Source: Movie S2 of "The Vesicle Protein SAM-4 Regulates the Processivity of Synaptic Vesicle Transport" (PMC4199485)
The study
The authors use the touch receptor neurons of living C. elegans to ask how the transport of synaptic vesicles along neurites by the kinesin UNC-104/KIF1A is controlled, and what the protein SAM-4 does in it.

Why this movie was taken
It is the green channel of a two-colour recording of worms expressing GFP-RAB-3 (a synaptic vesicle marker) and SAM-4-TagRFP in touch receptor neurons. Movie S1 shows both colours and Movie S3 the red channel. Only GFP-RAB-3 is seen here, as one panel, in a neurite that is probably a PLM neurite; the matching figure uses a PLM segment about 30 µm from the cell body. Spinning-disc confocal; green then red exposures of 0.33 s each, captured at 1 s intervals. The file has 60 frames. No clock or scale bar is visible; the rest of the genotype and which end faces the cell body are not stated for the movie.

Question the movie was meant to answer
How does the GFP-RAB-3 signal behave along the neurite over time: which parts move, if any, in which direction, and which stay in place?

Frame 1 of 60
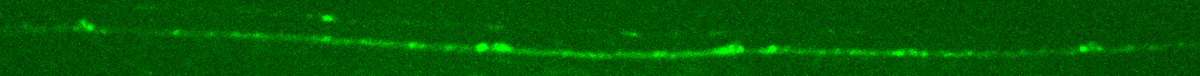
A touch receptor neuron, probably PLM, is supplying its distant synapses with vesicle material made in the cell body. Its long, thin neurite is packed with microtubules, and in *C. elegans* axons these mostly point their plus ends away from the cell body. UNC-104/KIF1A walks toward those ends carrying synaptic vesicle precursors, while dynein can pull the same cargo back, so carriers may run, pause or reverse. RAB-3, a small GTPase anchored in vesicle membranes by lipid tails, marks the cargo here; some GFP-RAB-3 may also be free in the cytosol. Later work identified SAM-4 as a subunit of BORC, which in worms acts through the GTPase ARL-8 to promote this transport [PMC10527734]. This channel tests how the cargo behaves.

At the start, GFP-RAB-3 is unevenly spread along the neurite. A few strong accumulations, some double or elongated, probably hold several carriers each, as at stalling or storage sites. Between them the shaft carries weaker signal, which the close-up resolves into faint patches, either small carriers or a mix of vesicles and cytosolic protein. The spots beside the neurite line up parallel to it, so they probably belong to a second, dimmer neurite, perhaps another touch receptor neuron's. One frame cannot separate moving from parked cargo, or show which way is outward.

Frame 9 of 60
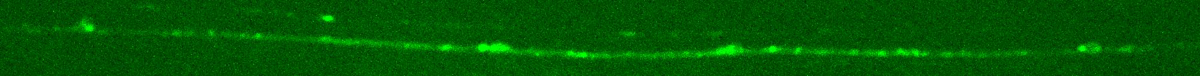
The neuron is moving some RAB-3 carriers along the shaft while much larger stores stay parked. Over these eight seconds the strongest GFP-RAB-3 accumulations hold their places and rough shapes, as expected if their vesicles are tethered, or stalled without productive motor engagement. Slight changes in outline could be internal rearrangement or focus.

Between them, the weaker patches re-sort within seconds. One carrier steps steadily leftward from within the middle segment, away from the large elongated cluster, and by about frame 6 blurs into resident signal partway to the double one. Farther left, a compact carrier runs the opposite way from frame 4, covering about twice that distance each second, and is just short of the double cluster by frame 9; resident patches on its path leave its identity probable. Beyond the large cluster, a brighter patch creeps leftward several times more slowly and stops by frame 8. Steady displacement of compact signal points to motor-driven carriers, since free cytosolic GFP-RAB-3 would spread out and blur.

Opposite directions would suit UNC-104 and dynein both acting here, but which run is outward remains unknown. The fixed stores show that the animal is not simply drifting. The dimmer parallel neurite also carries a slowly leftward-moving spot.

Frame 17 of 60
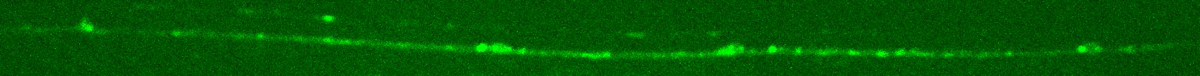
The neuron appears to carry RAB-3 cargo through a region of parked stores, rather than every moving carrier ending there. The signal that had stopped short of the double accumulation moves on rightward and merges with it by about frame 12. A compact patch then leaves its other side by frame 13 and keeps going, at a roughly similar pace, until it merges with a slower patch in the middle segment by frame 16. One carrier passing by is the simplest reading, but the arriving vesicles could have joined the store while others left it. The double accumulation keeps its place throughout, so passing traffic does not dislodge it.

The merged middle-segment signal brightens, then stretches by frame 17, perhaps because carriers overlap and begin to separate. Near the far-right accumulation, a small spot creeps leftward and then stalls. Short moves and pauses would fit intermittent motor activity or local obstruction; this channel cannot tell which, or whether SAM-4 is involved.

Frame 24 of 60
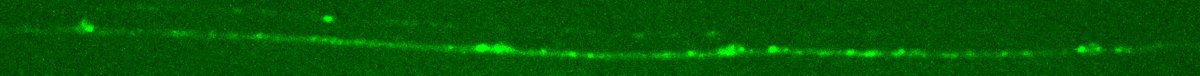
The stretched middle-segment signal resolves into cargo with different fates, supporting the earlier idea of overlapping carriers. By frame 18 a compact RAB-3 carrier separates and runs rightward, while the rest stays almost in place until frame 22. Neighbouring vesicles on the same stretch of axon can therefore differ in motility, probably through how many motors are active or whether they are tethered, rather than through a shared block of the track.

The runner is dimmer in frame 19 but keeps a quick pace, and probably the same carrier is near the large elongated cluster by frame 21. In frames 23–24 a compact patch sits slightly farther back, a short reversal, as dynein might drive, or other vesicles.

Two leftward departures then begin in the middle segment: one patch leaves the ground just before the cluster from about frame 22, and another splits from the parked remainder by frame 23. Both move at a fraction of the runner's pace. Beyond the cluster, the carrier parked there since frame 8 starts creeping leftward at about frame 20, so a stop of over ten seconds is not final. The large accumulations keep their places.

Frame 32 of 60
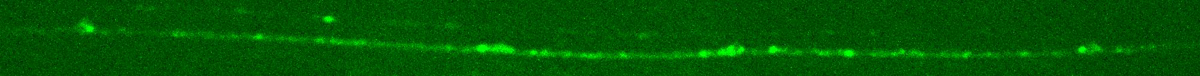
The neuron is carrying RAB-3 cargo leftward at several places while adding to parked stores. In the middle segment two carriers released earlier travel leftward, away from the large elongated cluster. One crosses about half the segment at a nearly even pace to frame 32. The other stops around frames 25–27, moves on quickly, then parks just short of the double accumulation by frame 30. Such stops could mark loss of motor traction or the end of a microtubule track; in worm motor neurons most pauses of this cargo occur at microtubule tips [PMC7873188].

Beyond the large cluster, a broad patch pulls apart by frame 27. Its nearer part creeps leftward, at about half the pace of the first carrier, and joins a stationary spot by frame 31, while its farther part lags behind and weakens. The joined spot is brighter and has hardly shifted by frame 32, so these vesicles have at least paused there. Overlap below the resolution limit does not show that membranes fused.

On the cluster's near side, the compact signal held back since frame 23 moves closer in frames 29–32. The large accumulations hold their positions, and opposite movements still do not reveal which way is outward.

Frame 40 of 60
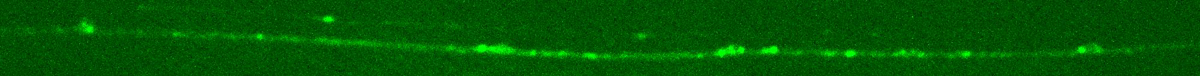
The neuron adds RAB-3 cargo to its large elongated store. The compact carrier that had paused against this cluster stretches toward it by frame 33, and by frame 35 most of its signal has joined the near edge, leaving a faint remnant behind. A bright lobe then shifts slightly deeper and holds from about frame 37. A short advance followed by arrest suggests that a motor pulled most of these vesicles in, after which they lost traction or were tethered. The carrier might yet leave.

The smaller store beyond the cluster, enlarged a few seconds ago, gives some cargo back: over frames 33–36 a piece slides off its leftward side and then stops, and the store dims. Capture there was therefore partly temporary. In the middle segment another carrier moves leftward past resident signal in frames 34–36 before slowing.

Farther right, a small carrier moves leftward over frames 32–36, pauses, and probably reaches a resident spot that is brighter by frame 40. A faint patch also approaches the compact store from the large cluster's side, so that store looks stretched by frames 39–40. The other large stores stay in place, and cargo still moves both ways.

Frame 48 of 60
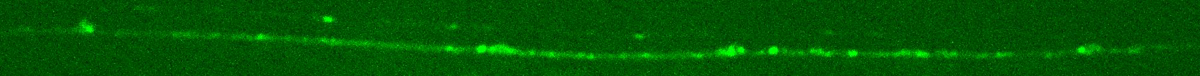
The neuron reverses one RAB-3 carrier and releases cargo from a resident store, so parked vesicles are not all permanently held. A spot that had sat since the start on the double accumulation's far side, away from the large elongated cluster, moves toward it from frame 43 and pauses beside it in frames 44–46. By frames 47–48 compact signal runs back leftward past the old resting place. One reversing carrier is the simplest reading. Purified dynein and kinesin-3 sharing a vesicle can produce runs, pauses and reversals [PMC10662051]. On the double accumulation's other side, the carrier parked nearby reaches its edge by frame 42.

Beyond the large cluster, the bright spot after the compact store stays strong to frame 45 but is smaller from frame 46, and new patches lie on its leftward side. Some of its vesicles have probably detached and regained motor traction, though cargo from elsewhere is possible.

Farther right, another carrier creeps leftward from frame 40, drops a smaller piece by frame 43, then closes up with it around frame 45. The patch that had stretched the compact store separates and moves back toward the large cluster by frame 43. The large accumulations hold their places, and outward direction remains unknown.

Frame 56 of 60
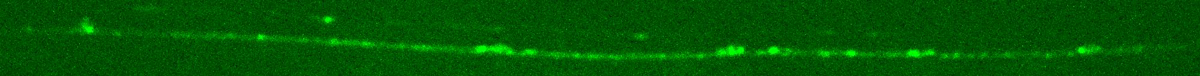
The neuron is carrying RAB-3 cargo leftward at similar speeds on both sides of the large elongated cluster. The carrier that had paused beside the double accumulation continues away from it, covering about the same distance each second from frame 47 to frame 54, then blurs into resident signal on that stretch. That steady pace suits engaged motors on a clear track.

Beyond the large cluster, one small carrier, likely released from the store that shrank around frame 46, moves leftward from about frame 50 and reaches the compact store's edge by frames 54–56. Its pace is about the same, so the axon there is not simply harder to travel. Stores may thus exchange vesicles.

Compact signal also rests on the double accumulation's other side from frame 49, near the place that an earlier carrier vacated, as if this stretch of axon repeatedly halts cargo. Farther right, loose RAB-3 patches draw into a brighter cluster by frame 55, and a second lobe abuts it at frame 56. The combined signal there rises by about a third in frames 54–56, so vesicles have arrived as well as bunched up. The largest stores stay fixed, and which way is outward remains unknown.

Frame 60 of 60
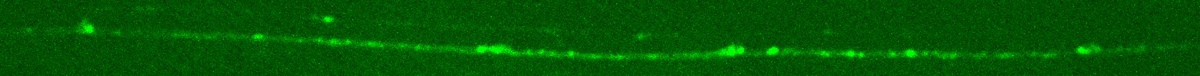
The neuron ends the recording with one small store loosening and another tightening. Just beside the double accumulation, toward the large elongated cluster, a RAB-3 patch keeps its place through frame 58, shifts rightward by frame 59, and by frame 60 is two weaker spots, as when motors engage on some vesicles while others stay held. A compact spot farther along, already faint at frame 59, brightens by frame 60. It probably did not come from this patch: it appears while the patch is still whole and too far away for the pace of other carriers. It is more likely a second carrier, or resident signal there gathering.

Beyond the large cluster, the newly gathered cluster and its abutting lobe draw together by frame 58 and leave one compact spot by frame 59. Their combined signal has dropped by about a fifth since frame 56, so the vesicles are packing closer while some probably leave. The carrier that reached the compact store stays beside it.

Across the minute, the largest stores remain fixed while small carriers move both ways, join and leave. This channel alone cannot identify outward traffic or SAM-4's role.

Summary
Touch receptor neurons supply their synapses by moving vesicle precursors along microtubules. UNC-104/KIF1A is the known outward motor and dynein can pull cargo back. GFP-RAB-3 marks the vesicles here, so the movie follows cargo, not motors. Over about 59 s the neurite kept its largest RAB-3 stores in place while smaller carriers moved between and past them. From 3 s one compact carrier, or a close relay, ran rightward, passed through or exchanged with the double accumulation at 11–12 s, overlapped resident cargo in the middle segment, and neared the large elongated cluster by 20 s. From about 21 s two carriers left the middle segment leftward more slowly, and one parked beside the double accumulation. Beyond the large cluster, cargo crept leftward and joined a resident spot by 30 s, which shed a piece at 32–35 s and more at about 45 s. At 32–34 s a paused carrier mostly joined the large cluster. At 42–53 s another carrier probably ran toward the double accumulation, paused and reversed. The neurite thus appears to hold long-lived stores beside cargo that runs, pauses, reverses, joins and leaves. A dimmer parallel neurite also carries moving spots.

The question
The movie answers this largely. The signal is mixed: the double, large elongated and two outermost accumulations stay put from frame 1 to 60, while smaller patches move. Movement goes both ways: rightward in frames 4–21, 29–36 and 42–44; leftward in frames 1–5, 22–32, 34–36 and 46–54, and repeatedly beyond the large cluster. There, clear net movement is mostly leftward. Patches pause, merge or separate (frames 16–18, 33–37, 45–47). Individual identities are often uncertain because carriers overlap between one-second samples. Outward and inward cannot be assigned, since the cell body's side is not stated. In the companion channel the four largest stores are also the strongest, immobile SAM-4-TagRFP sites; co-movement with single carriers is too weak there to judge from a few tracks.

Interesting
1. Speed seems to depend on direction more than on place. The clearest rightward runs cover two to several times more distance each second than most leftward ones, and leftward carriers on both sides of the large cluster can keep the same pace. Two motors, or one motor engaged to different degrees, could explain this. The contrast is clear, but rests on few rightward runs. Kymographs from many oriented animals, with and without reduced dynein or UNC-104 activity, would test it.

2. Stores seem both to capture carriers (frames 31–37, 54–56) and to release them (33–36, 45–47), while cargo may also pass through (12–13). They may differ in kind: the compact store is nearly as bright in RAB-3 as the largest ones but has about a third of their SAM-4-TagRFP signal. The tagged protein may collect at some stores only, or partly aggregate. Photoconverting one store would measure exchange, and electron microscopy would show whether vesicles cluster or membranes fuse.

3. Neighbouring vesicles on one stretch can part, one running while the rest stays (frames 17–18), and a parked carrier can restart or reverse (20–24, 43–48). This suggests that motor recruitment or tethering is set carrier by carrier, though microtubule ends could also impose stops, as in worm motor neurons [PMC7873188]. I am moderately sure of these events. Faster imaging of RAB-3 with tagged UNC-104 or ARL-8, and marked microtubule ends, could separate the two.

